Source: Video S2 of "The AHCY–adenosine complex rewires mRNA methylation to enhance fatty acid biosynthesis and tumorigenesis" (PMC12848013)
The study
The authors ask whether adenosine (ADO) bound to AHCY, an enzyme of the methionine cycle, affects mRNA methylation in human cells. They built a fluorescent sensor to follow ADO bound to AHCY in living cells, and a chemical switch to manipulate it.

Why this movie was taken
It tests the switch. Live HEK293T cells express Sensor C1 (AHCY carrying an inserted circularly permuted GFP; green, designed to brighten when ADO binds AHCY) fused to ABI, together with adenosine deaminase (ADA, which breaks down ADO) fused to PYL1. The plant molecule abscisic acid (ABA) is used to bring ABI and PYL1 together. Cells sit in Tyrode's solution with glucose; 100 µM ADO is applied, then 3 mM ABA. The labels ADO and ABA refer to these additions. Single panel, green channel only, spinning disk confocal. Scale bar 10 µm. The frame interval and total duration are not stated.

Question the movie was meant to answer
Does the green fluorescence of the cells change with each addition, and if so how, when and where?

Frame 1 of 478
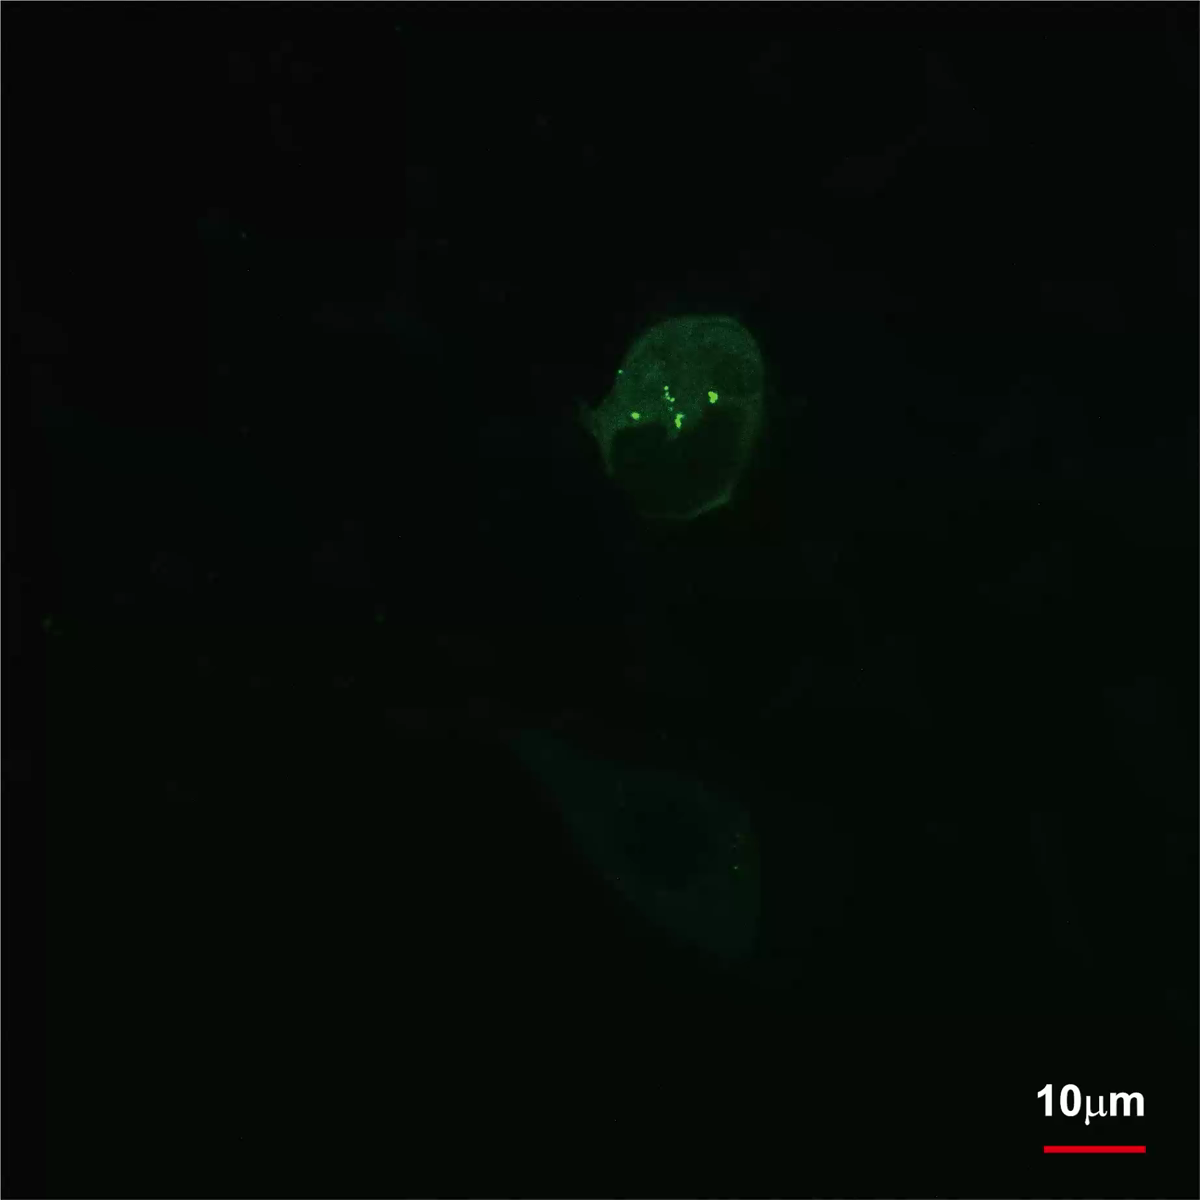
These HEK293T cells carry a switchable adenosine circuit, and it is now at rest. AHCY normally splits S-adenosylhomocysteine into homocysteine and ADO, a reversible reaction that keeps this methyltransferase inhibitor from building up. In Sensor C1, ADO binding to AHCY should change the environment of the inserted cpGFP chromophore and brighten it. Added ADO would probably enter through equilibrative nucleoside transporters. ABA should then make PYL1 grip ABI, docking ADA onto the sensor, where it can deaminate ADO to inosine right beside the binding site. The experiment asks whether ADO loads the sensor and whether recruited ADA unloads it.

No addition is marked yet, so this is the baseline. The spindle-shaped cell shows only a faint, diffuse cytoplasmic signal around a darker oval, probably its nucleus, which fits a mostly cytosolic fusion with little ADO bound. The rounder neighbour is brighter, with intense puncta beside a large dark region that may be nucleus or vacuole. Its brightness need not mean more ADO, because a single-channel signal also scales with expression. The puncta are probably aggregated or lysosomal sensor, so the diffuse cytosol is the better place to look for a response.

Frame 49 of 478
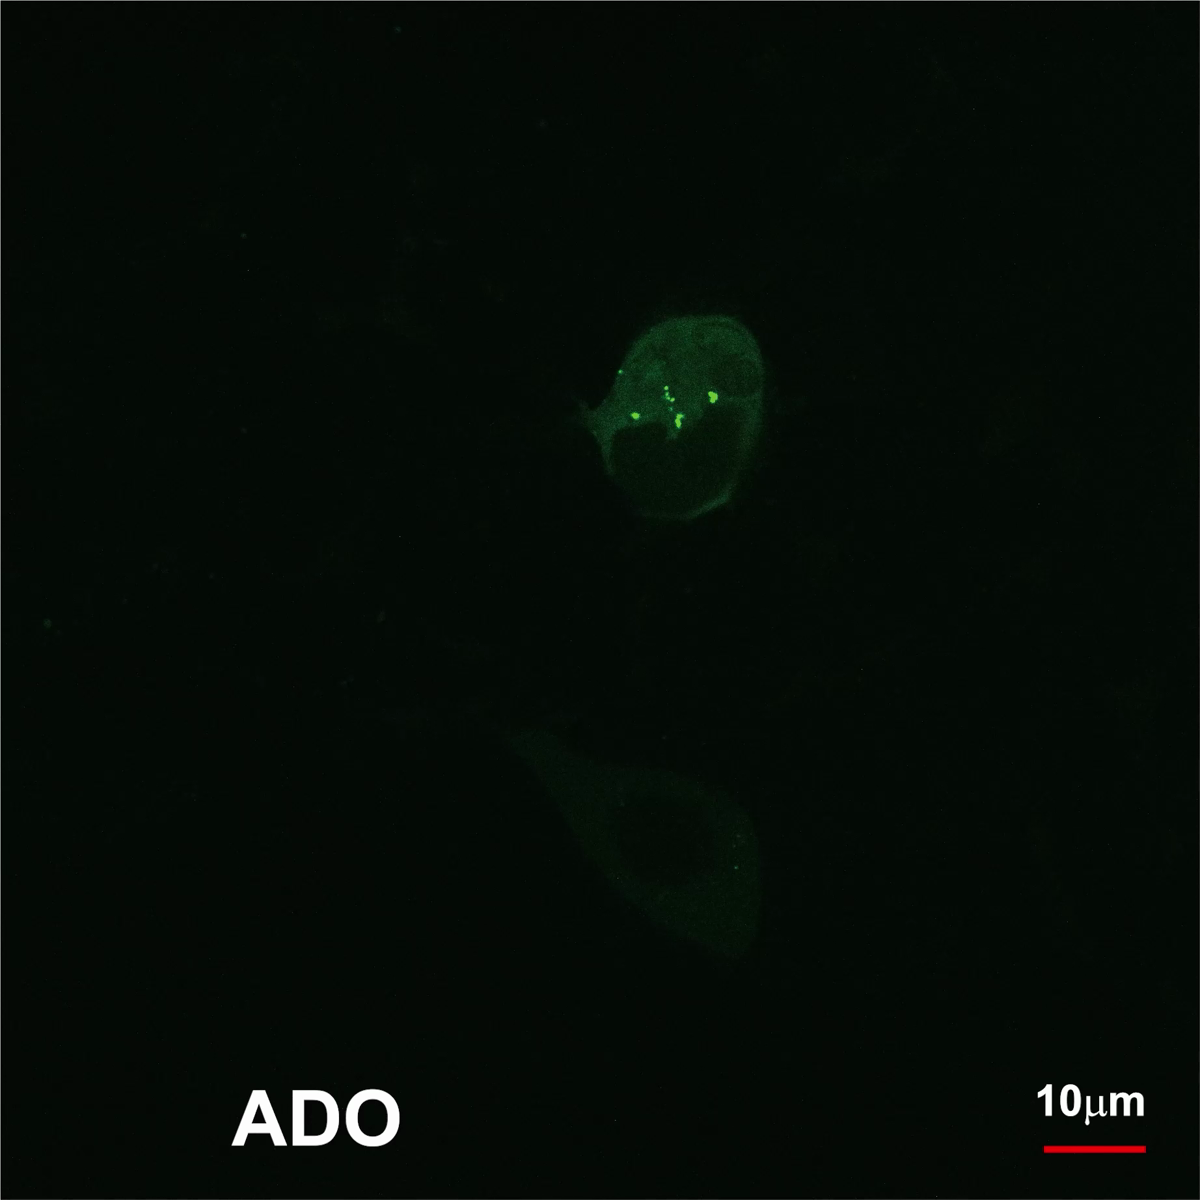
ADO is now marked as present, but the cells have not been seen anew since it arrived. Both HEK293T cells look the same as before the label down to the image noise, so this is the baseline picture held on screen. The dim cytosol of the spindle-shaped cell and the brighter, punctate cytosol of its rounder neighbour therefore still describe Sensor C1 at rest. The unchanged signal is not evidence that the sensor is slow, and the unchanged outlines do not show that focus is stable. The slight earlier change in texture is video compression, not ADO binding.

A real lag would be plausible. ADO must mix through the bath, cross the membrane and outrun adenosine kinase, which normally traps it as AMP, before it can occupy AHCY. The undocked ADA-PYL1 may also remove some, since nothing in the design switches the enzyme off before ABA. The next newly recorded image is the first that can test for binding.

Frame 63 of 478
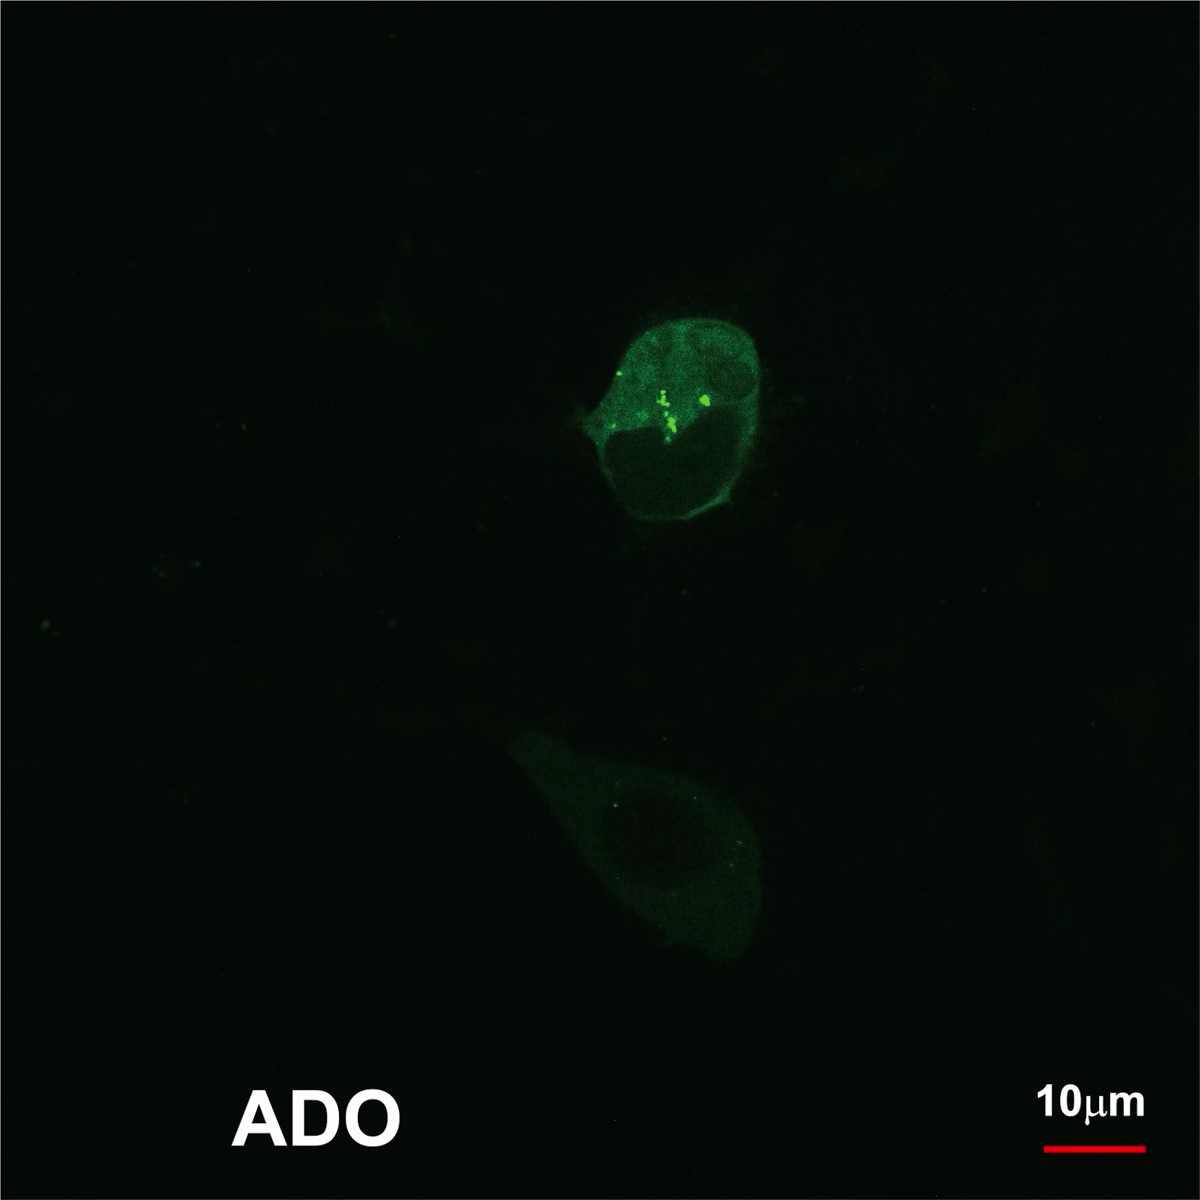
Both HEK293T cells now show their first rise in Sensor C1 fluorescence, as expected if ADO has entered and is occupying AHCY. The rounder cell's diffuse cytosol reaches about 1.7 times its baseline, and its thin rim brightens with it. The spindle-shaped cell is much dimmer, yet its cytosol rises about 1.5-fold, so a weak signal here does not mean a weak response; it probably expresses less sensor. The rounder cell's large compartment stays comparatively dark but also gains signal in proportion, which could be a little sensor inside it or cytosolic glow from above and below. Binding probably rearranges AHCY around the cpGFP and brightens sensor already present.

The whole rise falls between one recorded image and the next, so it is fast relative to the sampling but its rate is hidden. The puncta and the spindle-shaped cell's edge also changed between these images, so some focus shift is possible. Two cells brightening together across their cytosol still favours ADO loading.

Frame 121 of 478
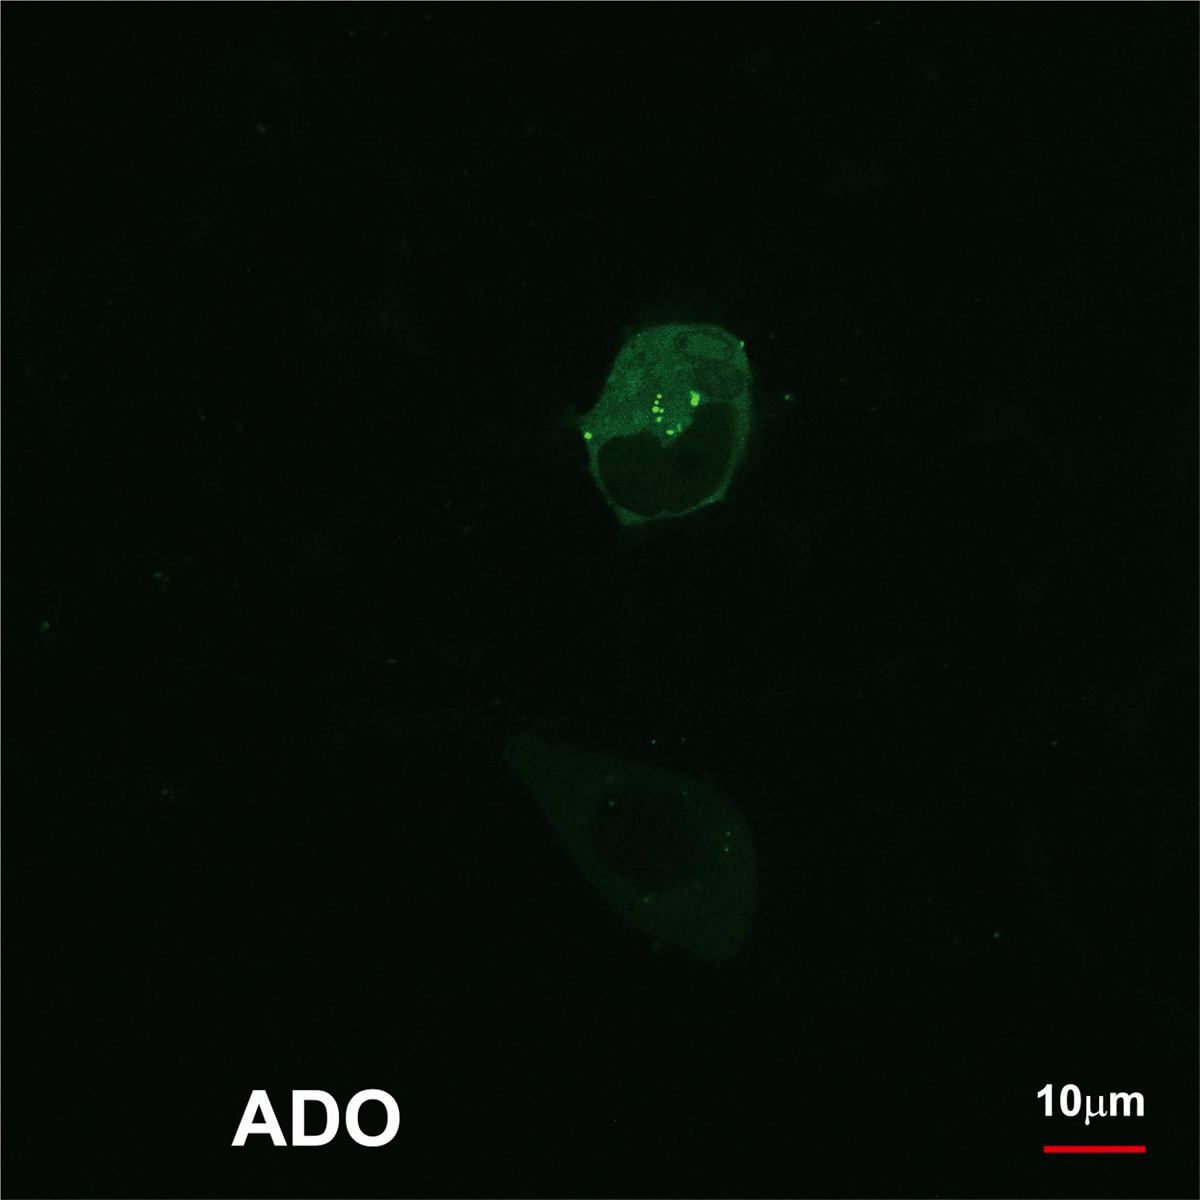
Sensor C1 stays loaded in both HEK293T cells, with a slow sag instead of a further rise. Each cytosol loses a little under a tenth of its peak signal but remains well above baseline, about 1.6-fold in the rounder cell and 1.4-fold in the spindle-shaped one. This is close to a steady state, with ADO entry and AHCY binding balanced by unbinding, adenosine kinase and perhaps unrecruited ADA-PYL1. Mild bleaching or slow ADO clearance could each produce the sag. The undocked ADA present does not reverse the signal while ADO remains in the bath. The level could mean partial or full occupancy.

The rounder cell's puncta keep rearranging: a bright one settles at its pointed corner while the central cluster spreads apart, which fits vesicles better than fixed aggregates. The lower edge reshapes slightly. A darker round spot is now clear inside the large lobed compartment, resembling a nucleolus, so this compartment is probably the nucleus and not a vacuole. Because both cytosols stay raised through these changes, a brief focus shift is a less likely cause of the earlier rise.

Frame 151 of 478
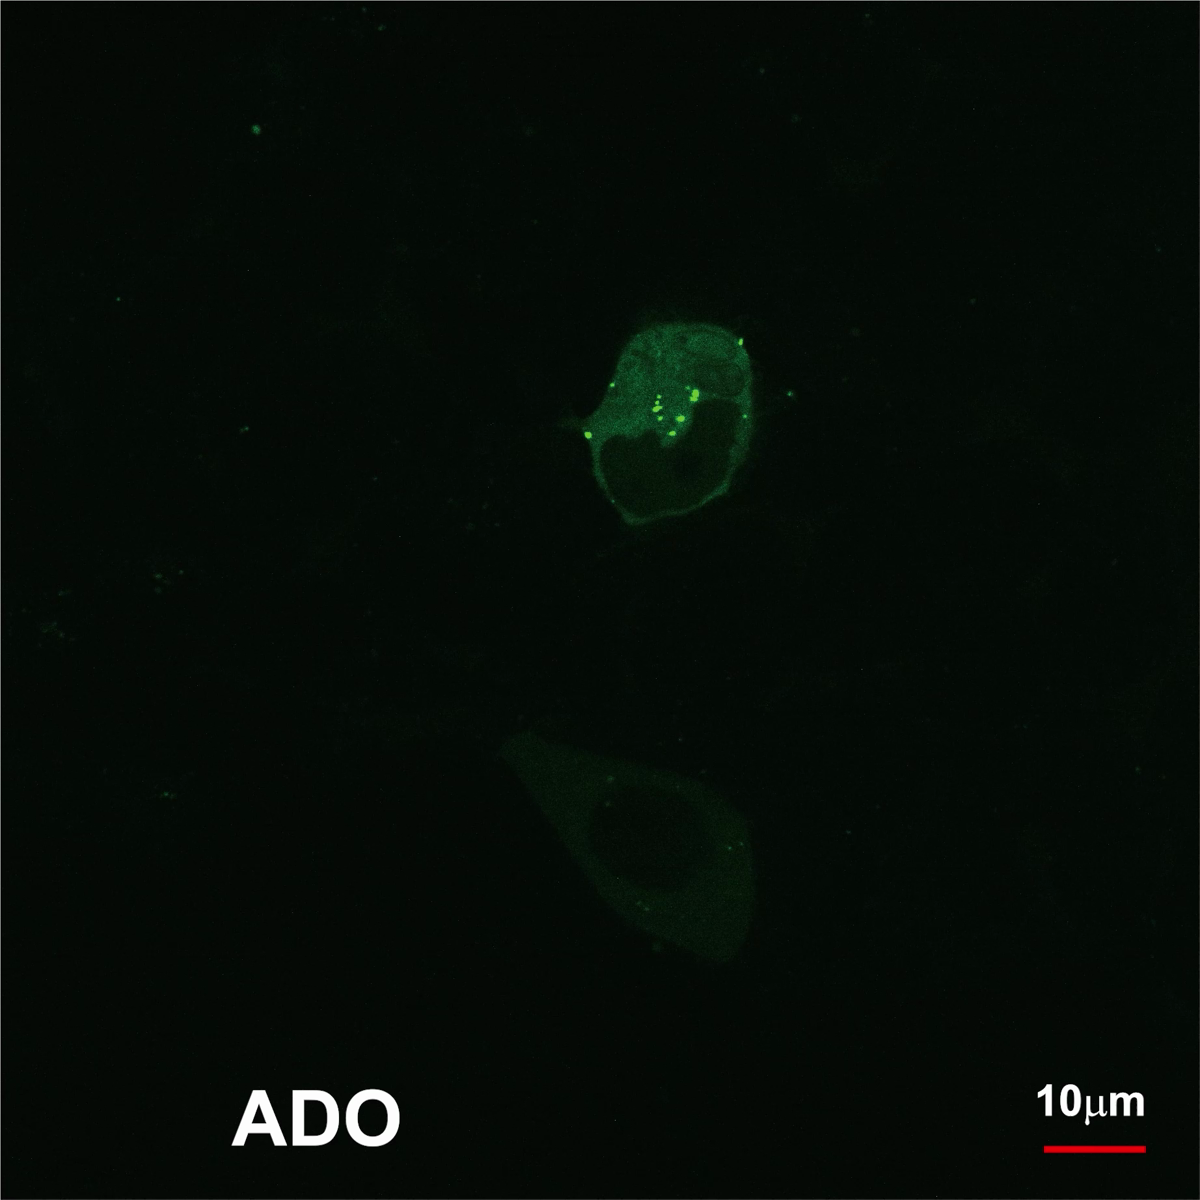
Sensor C1 stays loaded in both HEK293T cells with ADO still present and no ABA yet, although the rounder cell continues to dim gently. Its cytosol is now about 15% below its first ADO level, still well above rest, while the spindle-shaped cell holds near 1.4 times its own baseline. Because the two cells share the same illumination, simple bleaching does not easily explain a sag confined to the rounder one at this stage; slow ADO clearance or a change in cell shape could contribute. This gentle slope, not a flat line, is the reference against which ABA must be judged.

The rounder cell's central puncta first crowd along the border of its probable nucleus and then separate, while small ones become visible at the cell's edges. This fits vesicle traffic, perhaps with some entering or leaving the focal plane, and it says little about ADO binding. Each recorded image is held for 16 frames of the movie, so only changes from one held image to the next carry information about the cells.

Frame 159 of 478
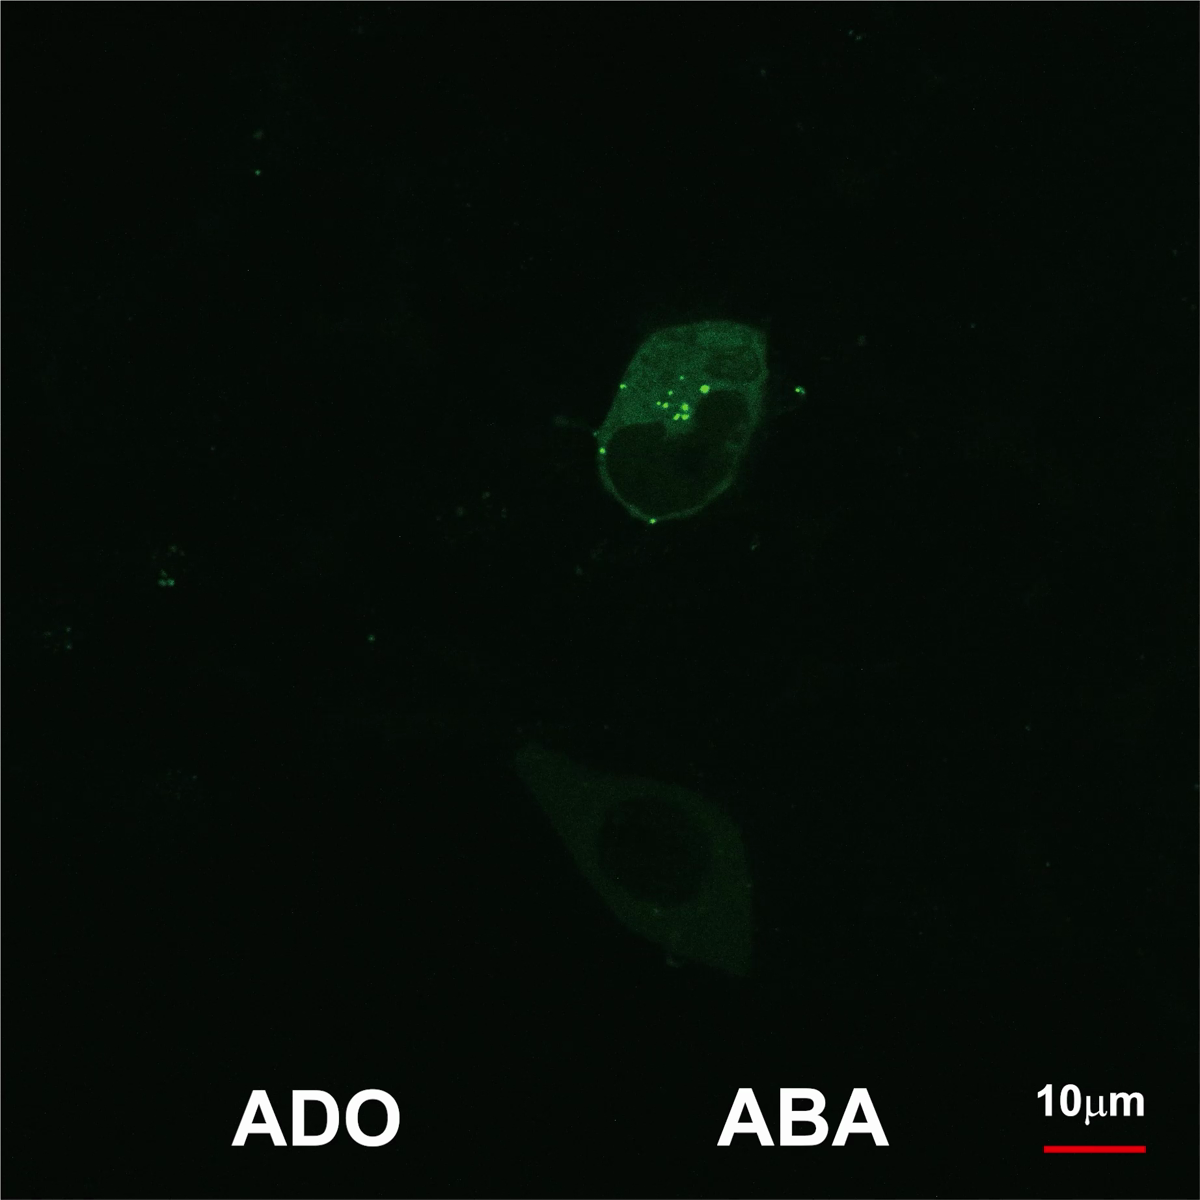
ABA has now been added, but Sensor C1 has not clearly unloaded. The rounder HEK293T cell's cytosol and rim are only about 7% dimmer than just before, in line with the slow sag already under way, and the spindle-shaped cell keeps its raised signal. ABA must enter the cells and join PYL1 to ABI before ADA is docked. ABA is a weak acid, mostly charged at neutral pH; in other cells a membrane-permeant ester of ABA recruits partners faster than ABA itself, presumably because it enters more easily (PMC8709788). Slow entry could therefore delay docking and may be why 3 mM is used. Even then, bound ADO probably has to leave AHCY before ADA can deaminate it, while the bath keeps supplying more.

The two cells shift by up to about 1 µm in different directions and change outline, and puncta inside and outside them rearrange. This points to elapsed time or disturbance from the addition, not recruitment, which has no marker of its own here. A later cytosolic fall would fit local ADO removal, but acidification by ABA could also dim cpGFP, so an ADA-free control would matter.

